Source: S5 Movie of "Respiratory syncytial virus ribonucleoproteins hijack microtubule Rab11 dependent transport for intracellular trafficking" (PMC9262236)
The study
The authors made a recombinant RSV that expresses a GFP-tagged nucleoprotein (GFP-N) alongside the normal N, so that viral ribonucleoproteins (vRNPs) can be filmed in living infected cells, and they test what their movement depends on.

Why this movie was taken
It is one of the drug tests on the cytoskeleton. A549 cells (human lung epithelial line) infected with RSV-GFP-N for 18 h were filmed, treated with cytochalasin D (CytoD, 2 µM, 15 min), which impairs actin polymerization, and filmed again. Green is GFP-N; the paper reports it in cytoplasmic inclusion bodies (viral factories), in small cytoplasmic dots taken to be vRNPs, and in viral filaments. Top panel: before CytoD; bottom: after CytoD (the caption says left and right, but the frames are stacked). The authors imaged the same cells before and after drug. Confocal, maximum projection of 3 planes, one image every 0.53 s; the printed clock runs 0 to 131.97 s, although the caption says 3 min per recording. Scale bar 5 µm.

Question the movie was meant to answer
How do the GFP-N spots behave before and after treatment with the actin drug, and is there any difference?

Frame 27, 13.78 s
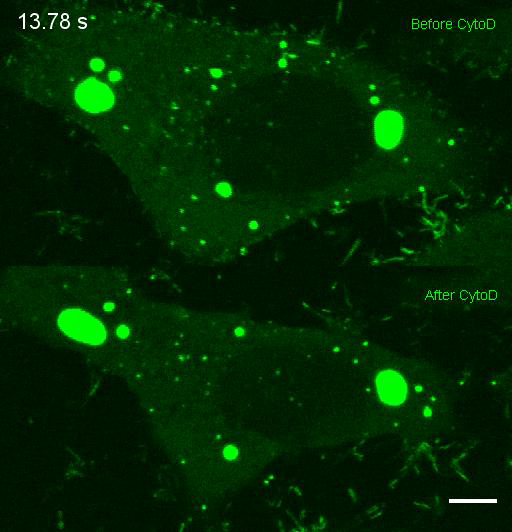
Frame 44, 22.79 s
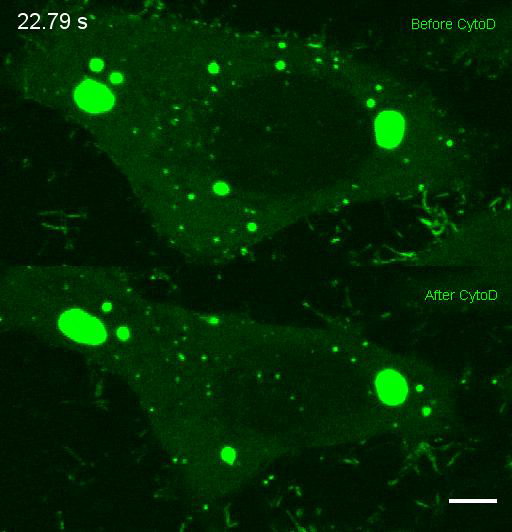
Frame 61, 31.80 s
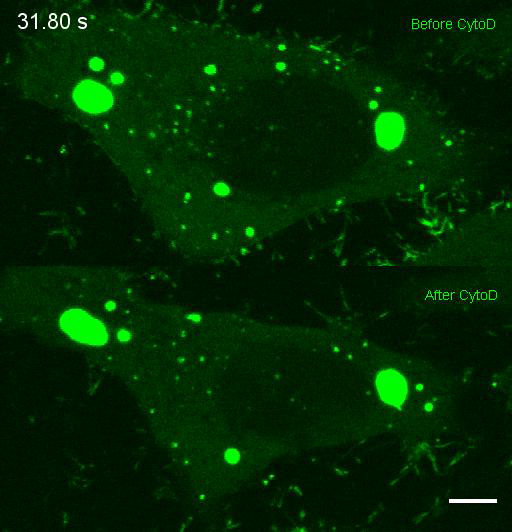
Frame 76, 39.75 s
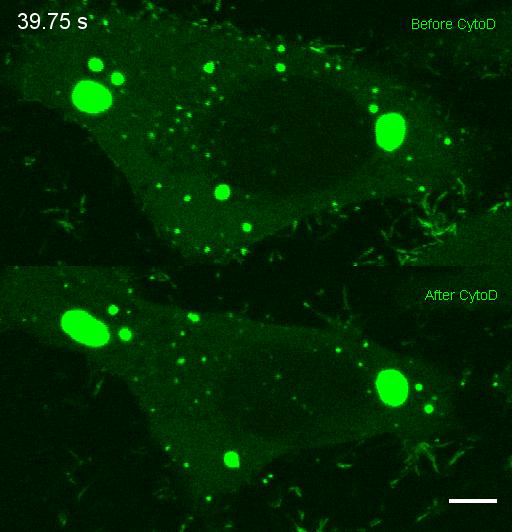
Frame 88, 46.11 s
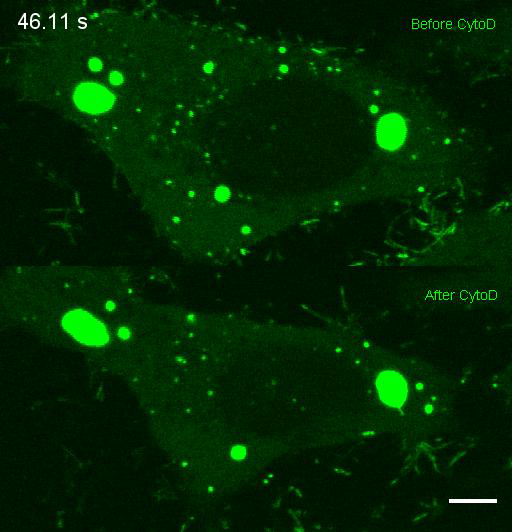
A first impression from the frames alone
Fast runs repeatedly end at N-rich bodies that were already resting there. Seen: many of the clearest runs stop next to, or merge with, a pre-existing GFP-N body instead of stopping in empty cytoplasm. Before drug, one run ends at the inclusion body above the nucleus (about 8-14 s). After CytoD, the piece from the lower inclusion body joins a resting dot (33-38 s), a lower-edge runner reaches a resting dot (42-46 s), an upper-edge runner stops beside a body (69-72 s), the piece released by the oval factory joins a dot at the cell edge (91-95 s), and another run ends beside two dots (111-113 s). Inference: resting bodies may mark track ends, track crossings or docking membranes, or N-rich material may stick to itself and catch passing cargo. Either would gather vRNPs at chosen sites, and the pattern persists under CytoD. These runs were noticed by eye, so selection could inflate the pattern.

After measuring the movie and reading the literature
Viral cargo sometimes stops at resting dots
In one cell infected with respiratory syncytial virus, 4 of 6 named fast runs of viral nucleoprotein really did end beside or at a dot that was already resting, but counting all runs did not settle whether this happens more often than crowding alone would give.

RSV nucleoprotein particles sit, run a few micrometres, and sit again. The first reader noticed striking runs ending at GFP-N dots already at rest and proposed docking places. Do those stops happen, and do they exceed what crowding predicts?

They happen: 4 of the 6 named events, all after CytoD in one cell, are stops beside or at a resting dot. Only one is a lasting join, a piece from the lower inclusion body whose target dot brightens. An upper-edge runner stops about 0.55 um from a dot. Two particles settle beside a third dot within a second; that dot brightens only several seconds later. The piece from the oval factory brightens an edge dot only for some seconds. The 42-46 s run ends 1.8-1.9 um from any bright body, and the pre-drug event is ambiguous.

The general pattern is not settled. The key missing test is whether my tracker finds docking runs as readily as other runs; it found 2 of the 4 confirmed ones, and that could not be tested further. With it, ends were no closer to bodies than shifted points within 0.9 um (24% against 28% before drug, 15% against 19% after), but at 1.2 um the treated panel is marginal (42% against 28%, p=0.045), and ends beat mid-path points. In 0 of 3 other movies do ends exceed shifted points (27/148, 18% against 24%), yet they exceed mid-path points (12%). Ends there fall below chance at 0.6 um, a sign that runners are lost near bodies.

A second tracker finds an excess: 47% against 20% before drug, against every null, and 32% against 15% after, which disappears against uniform or rotated controls. Wobbling bodies inflate it. Ends are near bodies more often than starts at 0.9-1.2 um, not at 0.6 um. In the direct tracker, 43 of 58 close encounters were passes; in the second, 12 of 26, with depth flattened.

The economical reading is stop-and-go transport in a crowded cell plus selection by eye, about 60% likely (inference). A weak tendency to stop about a micrometre from resting bodies remains open. Cause is untested: nothing here separates track crossings, sticky N material and recycling endosomes. The source paper plots bursts and rests, says fast movement persists under CytoD, and warns of false tracks near inclusion bodies; I found no analysis of stopping places in what I read. Influenza vRNPs also move intermittently (abstract only).

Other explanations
(a) Weak but real stopping at track crossings, ends or shared corridors, about 25%. For: excess near 1 um rather than at contact, end-versus-start and mid-path differences. Against: no excess over nearby positions in S1, S6, S10; mid-path is biased if tracks break near bodies. Untested: needs labelled microtubules.
(b) N-rich material catches cargo, about 8%. For: 1 lasting join of 6 events; the dot of event 4 also brightens later. Against: event 3 is transient, event 2 shows no clear rise, particles of event 4 stay separate for seconds. Passes may be at different depths (maximum projection), so they are weak evidence against.
(c) Docking membranes such as recycling endosomes, about 5%. Untested: no Rab11a label here; S8 was not measured because its display mixes channels.
(d) Tracking artefact. Explains part of the second tracker's excess (ends at 0.00 um from wobbling inclusion bodies), not the events seen by eye.

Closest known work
Opened: PMC9262236 (source): intermittent fast vRNP runs on microtubules; what is left as new is only the location of run ends, which remains unproven as a pattern. Not opened, abstracts from search only: PMC3120830 influenza vRNPs move rapidly but intermittently on microtubules with Rab11 (same stop-and-go, other virus); PMC7873188 vesicles pause at microtubule ends in axons (candidate mechanism); PMC7512546 RSV inclusion bodies are membraneless organelles (bears on joining); PMC5680169 influenza vRNPs on modified ER and Rab11 vesicles (docking-membrane lead). No full-text check was made that these lack stopping at resting spots.

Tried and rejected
First run list: many false links and filament or clock-label hits, then tightened. Low body threshold counted speckle as bodies (about 210 and 134 per frame), raised; with it, ends were no closer than shifted points at 0.6 um (17% vs 22% before, 12% vs 17% after), although mid-path comparisons favoured ends in places. Background-removed tracker, all runs: 45/82 (55%) vs 33% before and 24/51 (47%) vs 26% after within 0.9 um, but many ends sit on wobbling inclusion bodies; stricter subset reported. Relaunch test found almost nothing and is not used. One combined script returned no output, redone per movie.

